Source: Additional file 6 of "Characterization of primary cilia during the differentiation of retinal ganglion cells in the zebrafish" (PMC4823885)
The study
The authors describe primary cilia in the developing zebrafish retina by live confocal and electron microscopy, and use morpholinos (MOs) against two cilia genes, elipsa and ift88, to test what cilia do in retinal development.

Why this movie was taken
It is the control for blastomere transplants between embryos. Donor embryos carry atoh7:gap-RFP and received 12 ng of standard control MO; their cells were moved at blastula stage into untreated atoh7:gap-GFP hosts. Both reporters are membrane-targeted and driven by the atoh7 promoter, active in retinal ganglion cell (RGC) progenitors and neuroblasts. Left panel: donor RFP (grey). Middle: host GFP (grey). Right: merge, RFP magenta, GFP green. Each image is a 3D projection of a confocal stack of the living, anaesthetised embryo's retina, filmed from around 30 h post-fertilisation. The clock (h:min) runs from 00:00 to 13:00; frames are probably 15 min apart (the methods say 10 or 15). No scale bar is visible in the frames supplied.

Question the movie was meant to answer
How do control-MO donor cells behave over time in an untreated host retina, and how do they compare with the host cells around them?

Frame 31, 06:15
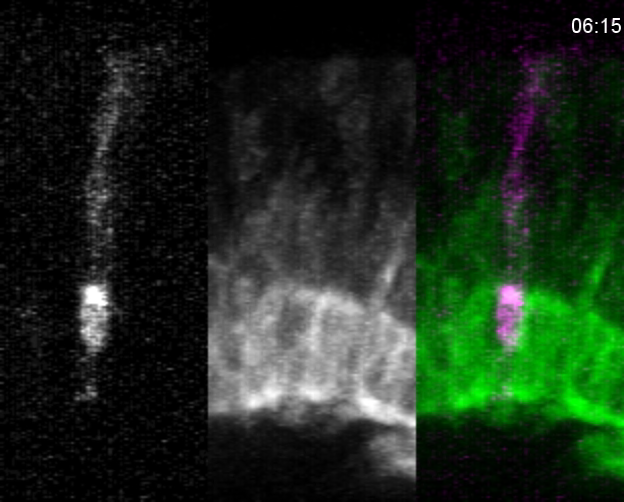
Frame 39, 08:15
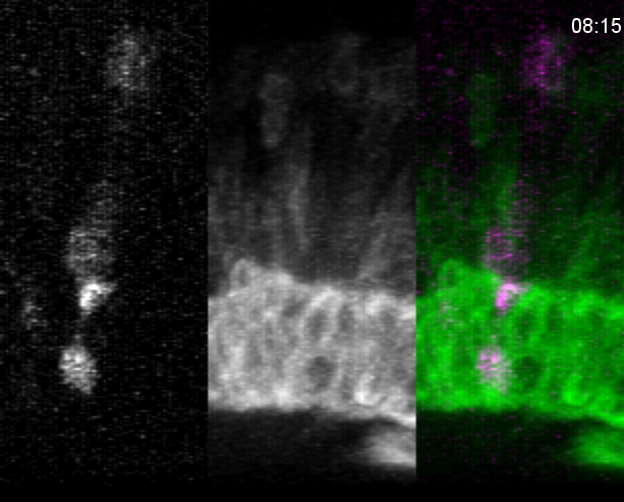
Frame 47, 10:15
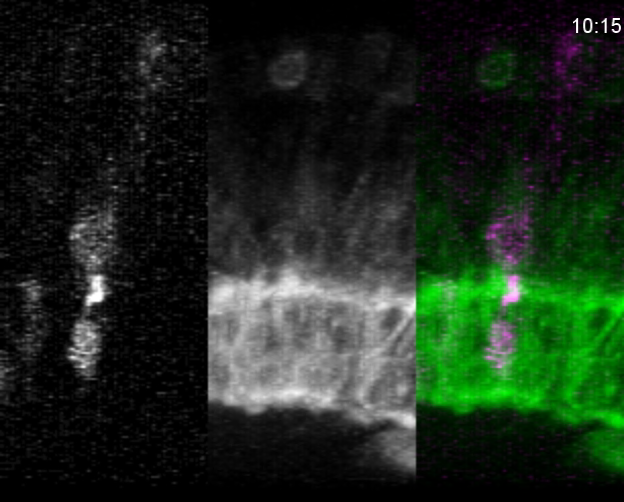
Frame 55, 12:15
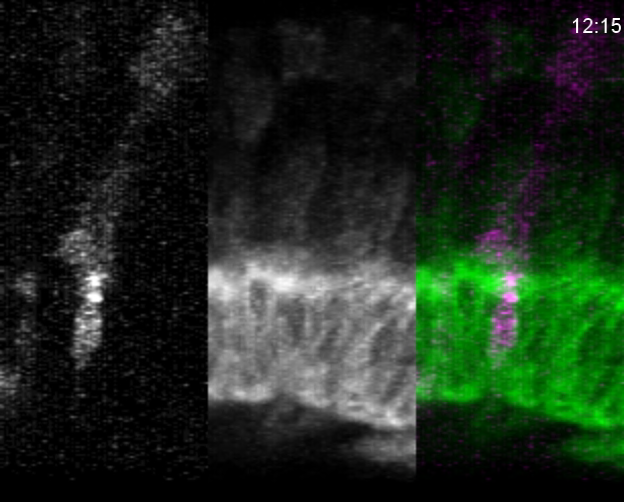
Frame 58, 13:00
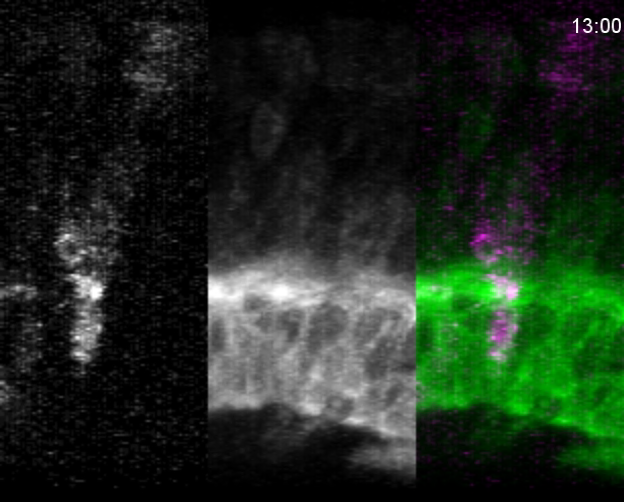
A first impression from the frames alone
The apical retina slides sideways over the ganglion cell layer, tilting the donor clone. Seen: the donor column is nearly radial around 02:00-04:15 (the first frame leans slightly the other way). From about 06:00 the apical donor body moves steadily to one side while the presumed RGC soma stays almost fixed. By 11:15-12:00 a line joining them is tilted by roughly 15-20 degrees (rough visual estimate). The tapered, later rounded, apical host cell drifts the same way between about 07:15 and 12:00. Host streaks above the layer and host cell outlines at one side of the layer also become oblique from about 10:00. Inference: donor and host cells share this movement, so it may be tissue shear between layers as processes spanning the retina are lost, not migration by one cell. Differential growth of the optic cup could drive it. It would also explain why the donor strand is oblique, which the notes left open. Rotation of the embryo with a changing projection angle is the main alternative.

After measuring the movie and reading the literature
Outer retina appears to shift over ganglion layer
In two of four testable zebrafish eyes the outermost retinal cells drift one way relative to the ganglion cell layer, tilting a labelled clone by about 15 degrees, but flat projections cannot separate true sliding of layers from a growing eye turning in the imaged volume.

The test that would decide this, registering the original 3D stacks to the lens and apical surface, cannot be run on these flat movies. A two-dimensional substitute leaves the main movie unresolved.

What is seen is firm. A control donor clone begins as a nearly radial column and ends oblique. The line from its apical body to the presumed ganglion cell soma leans about 2 degrees at first, 6.5 by 06:00 and about 15 from 11:15. The donor and all three host apical cells that could be followed move the same way. Between 06:00 and 13:00 the apical host band shifts about 28-40 pixels right while the ganglion cell band shifts about 13-23 left.

The first reading needs three corrections. Divergence starts near 04:00-04:15. The soma moves left early on, so it is not a fixed anchor. The ganglion layer itself changes: its basal surface turns by 8-9 degrees and streaks on its right side lean over.

Is it sliding or turning? The whole-field motion looks like a 9-10 degree rotation with little shear, within wide errors. Against that, rotation fitted to the ganglion layer alone is not clearly above zero, the apical edge hardly turns, the top of the ganglion layer turns back, and apical cells move at unequal speeds. After removing the ganglion layer's rigid motion, 25 pixels of apical drift remain, but the interval includes zero, and earlier frames without drift leave a similar value.

One-way drift occurs in two of four testable embryos. File 8 drifts left over a nearly still ganglion layer, and there an in-plane rigid rotation is rejected at both lags, although the size of the remainder is unstable. This is the best case for sliding; turning out of the image plane remains possible. File 7, the other control, has no one-way slip, and file 10 drifts oppositely at its two sides.

The paper does not discuss the tilt in the passages read. Fig. 10a and its high-resolution version stop at 06:15, before most of it; Fig. 10b shows the file 8 clone oblique without comment. Published zebrafish work corrects rotational drift and describes tangential migration of single cells. A limited search found no report of shared layer displacement.

My judgement, by inference: changing eye geometry and orientation about 55%, true sliding 25%, individual migration 20%. The proposed cause, loss of spanning processes, is untested.

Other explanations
1. True sliding of apical over basal layers (about 25%). FOR: 2 of 4 embryos show donor and host apical cells moving together against the GCL. In 1 of those 2, file 8, the apical drift left after removing rigid GCL motion is -98 px (95% -136 to -64, lag 2) or -51 (-92 to -10, lag 1), excluding zero at both lags; its apical edge also steepens 12 to 18 deg, opposite to a rotation that would tilt the clone left. AGAINST: 2 of 4 embryos show no one-way slip; the residual in the main movie includes zero; file 8's size estimate is unstable between lags, its whole-field fit noisy (du/dy +0.14+-0.08, dv/dx +0.19+-0.14), and out-of-plane turning or projection change is not excluded there. Its donor cells are cilia morphants, though its host is untreated. The proposed cause, loss of retina-spanning processes, is untested; tilt starts near 04:15 while host streaks still span much of the depth (visual).
2. Individual lateral migration, e.g. prospective horizontal cells (about 20% as the main cause). FOR: unequal speeds; the late host cell moves sideways and basally; tangential horizontal-cell migration is published. AGAINST: donor and 3 of 3 host cells share a direction. Cell identities are not known.
3. Splice, noise or registration jump: rejected as the cause of the relative shift; it is gradual, graded with depth and present in both channels.

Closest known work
Nearest: PMC4529032 (opened, passages): live zebrafish retina, translational AND rotational xy drift corrected before tracking; horizontal and some amacrine cells move tangentially. Same: sideways movement, with rotation treated as nuisance. Differs: from about 50 hpf, single cells, no interlayer displacement measured. What would be left as new is a shared apical-versus-ganglion-layer displacement, and only if 3D registration keeps it.
PMC9208757 (opened, passages): horizontal cells move radially and tangentially; RGCs and photoreceptors keep radial routes. Individual migration, not shared drift.
PMC6117063 (opened; few matching passages): isotropic retinal growth by cell height increase (abstract); no sliding in the passages.
PMC6588021 (opened): columnar zebrafish clones at 72 hpf; tilt not measured in the passages.
PMC3485567 (opened): no tilt text found; cites Fekete 1994 on chick clone dispersion, not opened.
PMC8356022 (abstract only): passive basal, not lateral, displacement of photoreceptor nuclei in mouse.

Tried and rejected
Single-frame apical-edge tracking was noisy and replaced by 3-frame means with robust slopes. Apical-band orientation was incoherent (0.09-0.17) and is not used. Ridge tracking of single GCL features gave one moving left and one nearly still. Clone-by-clone tilt in file 7 was abandoned because sister cells could not be followed. A first run of the rigid-residual test returned nothing; the lighter version ran. In file 8 the frames 22-30 apical band moved +0.64 px/frame, against its overall leftward drift, and frames 50-58 were nearly flat (-0.21). No micrometre measurements are given: the movie has no scale bar.

